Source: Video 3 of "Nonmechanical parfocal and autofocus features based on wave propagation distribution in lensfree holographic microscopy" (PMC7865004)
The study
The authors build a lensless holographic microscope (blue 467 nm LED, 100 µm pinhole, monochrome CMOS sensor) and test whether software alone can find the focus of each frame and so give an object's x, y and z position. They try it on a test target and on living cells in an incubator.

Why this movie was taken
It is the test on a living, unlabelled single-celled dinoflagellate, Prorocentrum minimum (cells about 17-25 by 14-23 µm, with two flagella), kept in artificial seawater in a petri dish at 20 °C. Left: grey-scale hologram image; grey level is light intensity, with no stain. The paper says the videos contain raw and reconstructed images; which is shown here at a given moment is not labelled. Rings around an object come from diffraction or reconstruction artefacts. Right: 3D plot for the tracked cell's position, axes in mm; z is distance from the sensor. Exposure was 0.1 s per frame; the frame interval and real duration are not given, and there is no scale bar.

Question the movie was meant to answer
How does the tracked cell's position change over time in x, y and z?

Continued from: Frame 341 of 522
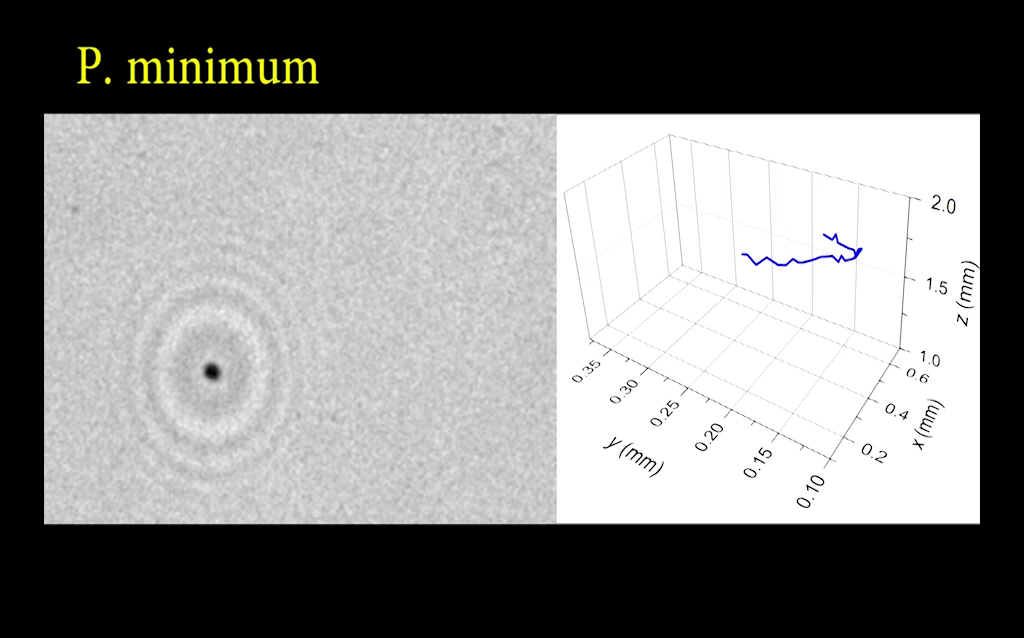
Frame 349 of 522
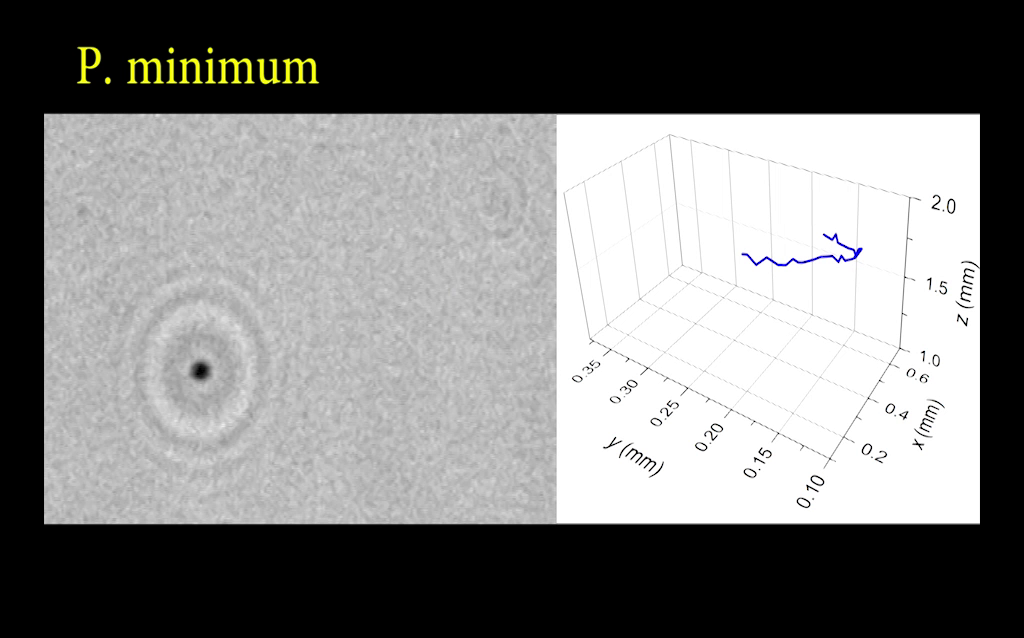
The cell resumes forward swimming, probably under renewed in-plane flagellar pull. After a run of repeated holograms, it advances once by about 0.6 body length (roughly 12 µm), almost entirely along its former lateral axis. The heading has therefore swung back from the recent deviation, and the body's long axis has returned to within about 10° of the new course, as a wavering course or wide helix would show, though one step cannot separate them.

The faint speck keeps drifting at its usual rate, about a third of a body length, against the cell's advance. The slow current therefore hides some of the cell's effort: relative to the water it gains nearly a full body length. The cell had been carried back when it made little headway, and now outruns the same current, which is strong evidence for self-propulsion.

The outline lengthens again from about 16 to 18 µm as the step recovers, which fits a cell levelling back into the image plane, although focus could contribute. The track does not visibly lengthen and the diffraction rings keep nearly the same size, so no depth change is evident.

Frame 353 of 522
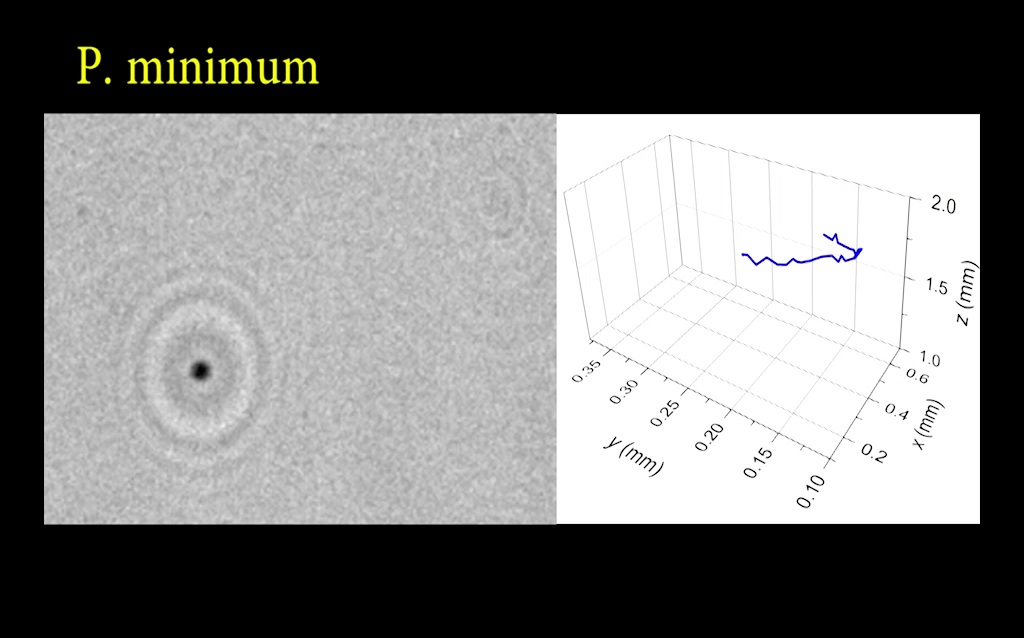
The cell shows no new movement, and this is best read as a repeated hologram, not a swimmer at rest. Its position, outline and diffraction rings stay the same, and so do the faint speck and the background grain, which fresh exposures would normally alter through sensor noise. At this size, viscosity would halt a *Prorocentrum* cell almost at once if its flagella stopped, so a real pause is physically possible, but these frames cannot show one.

The track does not lengthen either, so there is no new evidence about depth, heading or a helical path. The last real information remains the forward step back along the former lateral axis.

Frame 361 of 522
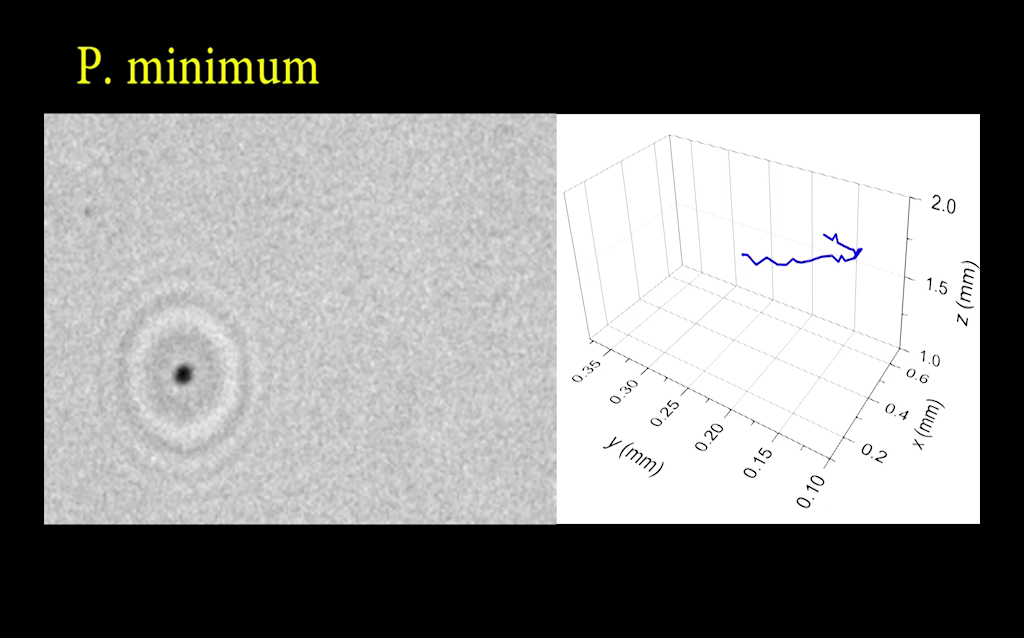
The cell swims on along nearly its former lateral axis, so the step back onto that course was not a one-off. It advances about one body length (roughly 17 µm), only about 10° off the axis, matching its earlier regular steps. Flagellar thrust has therefore probably stayed near its usual level, and the recent short steps look like a passing wobble, an out-of-plane excursion or uneven sampling, not lasting fatigue or arrest. The faint speck again moves the other way by about a third of a body length, so shared drift still does not explain the advance.

The body's long axis turns from close to the lateral axis to about 20° off it, slightly ahead of the path, as at the start of the earlier sways. It still lies roughly along the direction of travel; the outline looks elongated across the path only because the display is stretched that way.

The diffraction rings keep nearly the same size, giving no sign of a large depth change. The track does not visibly lengthen despite the cell's step, because the plot runs behind the hologram, so it cannot settle depth here.

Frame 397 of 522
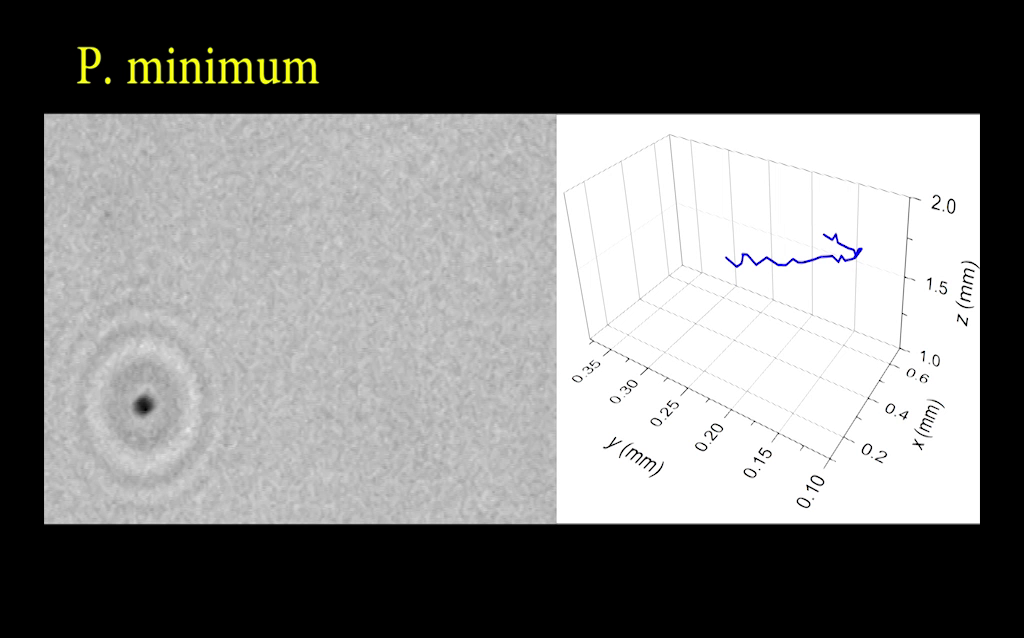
The cell keeps swimming at its regular pace but swings away from the lateral axis again. It covers about 2.5 body lengths (roughly 50 µm) in three steps of about 15-17 µm, separated by repeated holograms. Its heading goes from about 10° off that axis to about 30°, then 40°, then eases to under 30°. Because the step length hardly changes, both flagella are probably still beating steadily while the course wavers.

The faint speck drifts about a body length against the cell's lateral travel, and two other specks elsewhere in the field drift the same way at nearly the same rate. They mark a shared slow current that opposes the advance; this supports self-propulsion.

The body's long axis swings with the path, from about 20° to nearly 40° and back to about 13°, turning back before the heading does. The proportions stay close to 1.3 to 1, so this is yaw of an oval cell, not visible rolling. Such a linked swing has now recurred with similar spacing, about seven to eight holograms after the last, which strengthens the case for a helical path seen from the side, though regular side-to-side steering could mimic it.

The track adds a dip and an upward hook of about 60 µm, one of several zigzags larger than the cell's usual step. Autofocus error is more likely than a real rise.

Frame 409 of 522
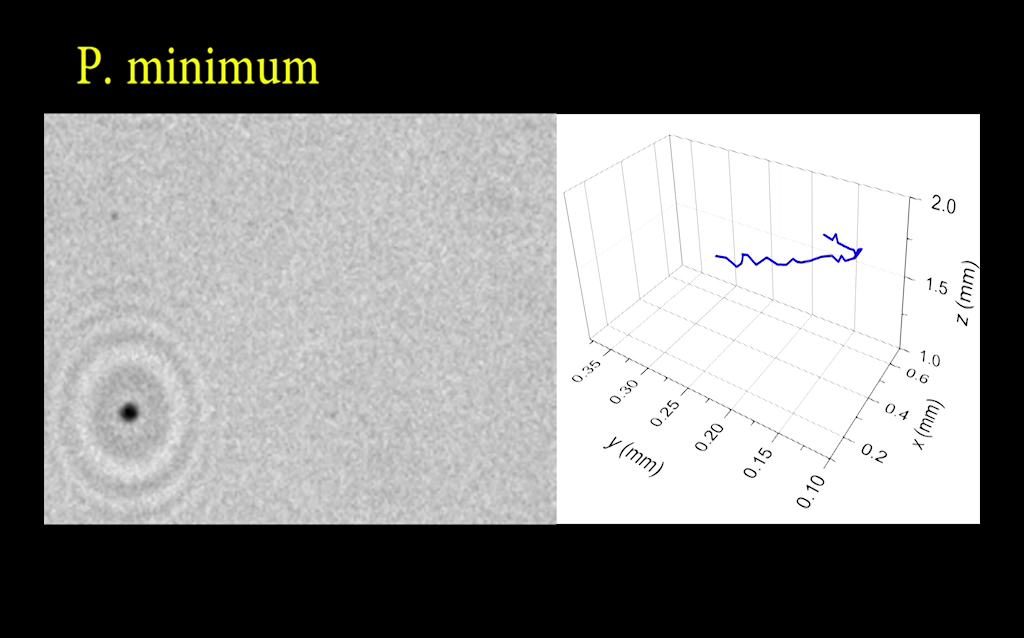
The cell keeps swimming at its regular pace, and its heading eases back toward the lateral axis. After a run of repeated holograms, it advances once by about 0.9 body length (roughly 16 µm), about 20° off that axis compared with about 40° at the widest part of the last swing. Both flagella are therefore probably still beating steadily. The partial return fits a helical sway, but an irregularly steering cell would look the same. The faint speck again shifts the opposite way by about a third of a body length, so shared drift does not explain the advance.

The body's long axis continues back to within about 10° of the lateral axis, a little ahead of the path as in earlier swings. The silhouette looks rounder and more compact mainly because the oval cell now lies across the stretched direction of the display; its true proportions are unchanged, so no roll is shown.

The track gains a nearly level limb, which belongs to an earlier hologram. Sideways travel along both axes could largely produce it, so the hook just before does not grow into a sustained rise.

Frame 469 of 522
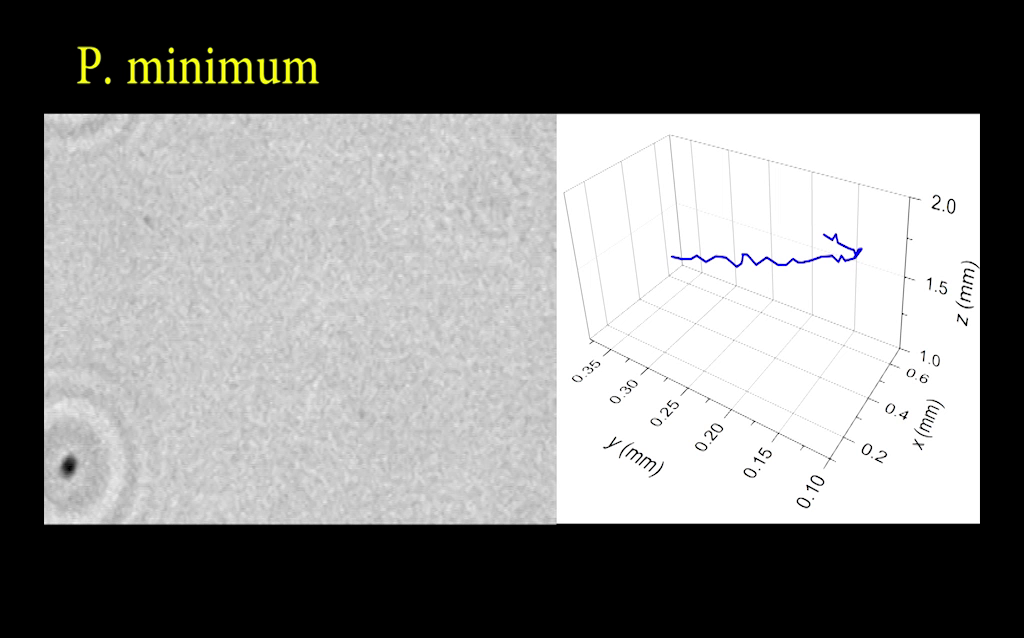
The cell steers into a sustained turn while swimming at its regular pace, covering about four body lengths (roughly 75 µm) toward the field's corner. After a repeated hologram, it takes five steps of about 13-17 µm, and its heading swings from about 20° to about 55° off the lateral axis. The swing arrives about seven holograms after the last one, so it could be the next sway of a helical path, but it is wider than any recent sway and has not yet reversed. A genuine turn, or a sway added to one, now seems at least as likely.

The body's long axis turns with the path, from about 10° to just over 50°, and keeps close to the direction of travel, as expected for a cell pulled anterior-first. It looks strongly elongated mainly because it now points along the stretched direction of the display; its true proportions barely change, so a roll onto its edge is not shown. The faint speck, and two others elsewhere in the field, drift steadily the opposite way laterally, again favouring self-propulsion.

Rings emerge at another edge, so a second object, possibly another cell, lies just outside.

The track adds small zigzags and a nearly level end. With the cell's ring size little changed, no sustained depth change is evident.

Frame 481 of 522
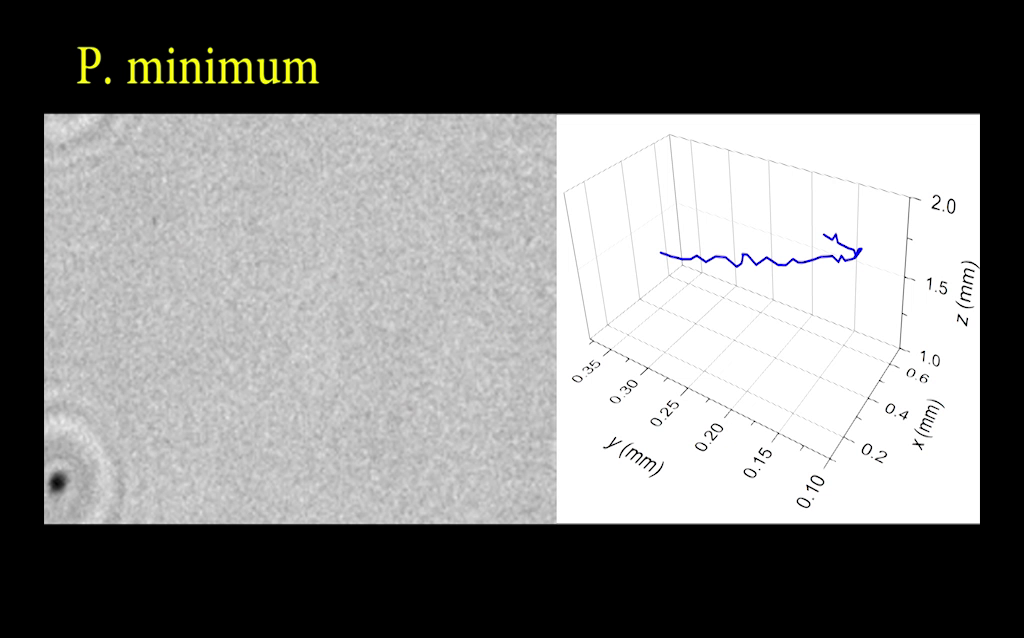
The cell stops tightening its turn and swims on toward the corner of the field. It advances once by about a body length (roughly 17 µm) at about 50° off the old lateral axis, slightly less than the heading it had just reached. Both flagella are therefore probably still beating steadily.

The body's long axis has swung back from just over 50° to about 40°. In the earlier sways the body turned back at about the same time as the path or just ahead of it, so the cell may be starting to swing back here too. One step cannot tell this from a lasting turn. The outline's rounder look comes mostly from this turn within the stretched display, with softer focus possible.

The second object's rings shift in roughly the tracked cell's direction, by more than a body length, while the faint specks keep drifting the other way. The object is therefore moving against the shared current and is probably another swimmer.

The track gains a short rising limb that the sideways step toward higher y can explain, so no climb is evident.

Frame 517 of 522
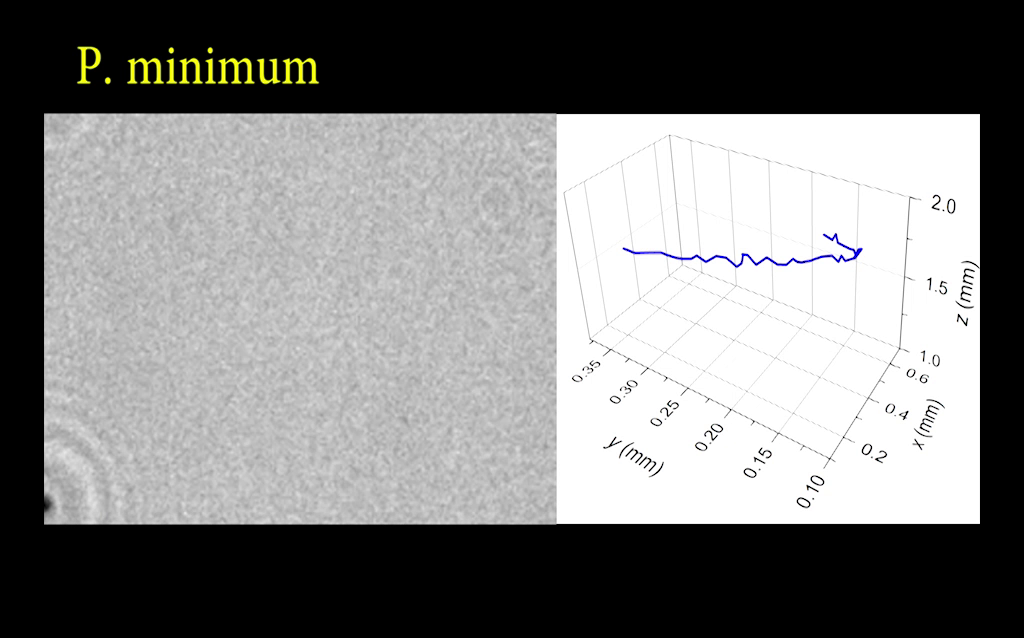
The cell swims on to the edge of the field and is leaving it, so its turn can no longer be followed. It first advances about 0.7 body length (roughly 14 µm) toward the corner, close to its recent heading. The dark body is then mostly cut off, while its rings shift about half a body length further, largely along the turned direction. At the last change the rings move back laterally by about 6 µm and a sliver of the body reappears at the edge. That is about the usual carry of the slow current, so the cell has probably stalled laterally again, as it did in earlier short steps; it may have slowed or pointed partly out of plane. Reversed swimming is not needed, and lasting arrest cannot be claimed.

The second object's rings shrink toward their edge, so it is probably withdrawing too. The faint speck again moves against the tracked cell's lateral travel before it is lost in the grain.

The track lengthens evenly toward higher y, ending in a slight upturn. A small rise is possible, but autofocus on a truncated hologram is less trustworthy. Overall, lateral swimming against a slow current is well supported, and so is a recurring sway of body and path; sustained depth change and a true helix are not established.

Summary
*Prorocentrum minimum* is driven by two anterior flagella, which typically pull the cell forward and roll it, giving a helical path. The flagella are not resolved here, so thrust is inferred from the cell's movement. Each hologram is held for about 12 frames, so still stretches are repeats. The cell follows a diagonal into open water (frames 1-63), staggers, slips back slightly and takes a new lateral course by frame 131. It then swims in steps of about 13-18 µm (0.7-1 body length), apart from short ones at frames 133, 181 and 325-337. From about frame 193 its course sways repeatedly, and by frame 469 it swings most widely, before leaving near frame 517. Allowing for a display stretched about 1.2-fold along y, its outline is a nearly constant oval, about 18 by 14 µm, whose long axis turns with the path; the round-to-oblique changes are therefore mostly yaw, and rolling is not shown. Several faint specks drift steadily the other way by about 5-7 µm per hologram, while fixed dust patterns stay put. The cell thus swims against a slow current, at about 21 µm per hologram relative to the water, and its brief slips back are about what that current would carry.

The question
The movie answers partly. Laterally, the answer is clear: the cell crosses most of the field, roughly 0.5 mm net. Along x it moves almost throughout from high to low values; along y it goes from about 0.17 to 0.125 mm, then reverses around the stagger and rises to about 0.31 mm (compare frames 1, 85, 169, 325 and 493). Depth is less clear. Read against the tilted axes, z lies at roughly 1.75-1.8 mm throughout, with some uncertainty in the absolute value. Most of its zigzag is a jump of about 45-60 µm between two levels from one hologram to the next, two to four times the cell's usual step, so autofocus error is the likelier cause. Ring size stays within a few per cent, so no sustained climb or descent is evident. The plot also runs behind the hologram, by up to about two holograms at the end. Without a frame interval, speed cannot be given.

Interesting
1. Body axis and heading sway together, with swings peaking near frames 205-217, 289, 385 and 469, about every 6-8 holograms. This could be a helical path seen from the side, or regular side-to-side steering; sparse sampling could also hide the true rhythm. I am confident of the sway, less so of a helix. Fast imaging with known timing and better depth precision could separate these.

2. The cell nearly stalls several times (frames 25-37, 85, 133 and 337), and its outline is about 1 µm shorter on average at short steps. It may tip toward or away from the sensor, then recover with a new heading; a changed flagellar beat or a focus change could contribute. I am moderately confident of the tip. High-speed imaging of the flagella, from the side as well, would test it.

3. The cell swims mainly sideways at near-constant depth, although the blue imaging light presumably shines along the depth axis. It may have no strong phototaxis under these conditions, or be guided by a nearby surface; its slow upstream course could also be chance. This is speculative from one cell. Tracking many cells while varying light, flow and distance from the dish floor would test these.

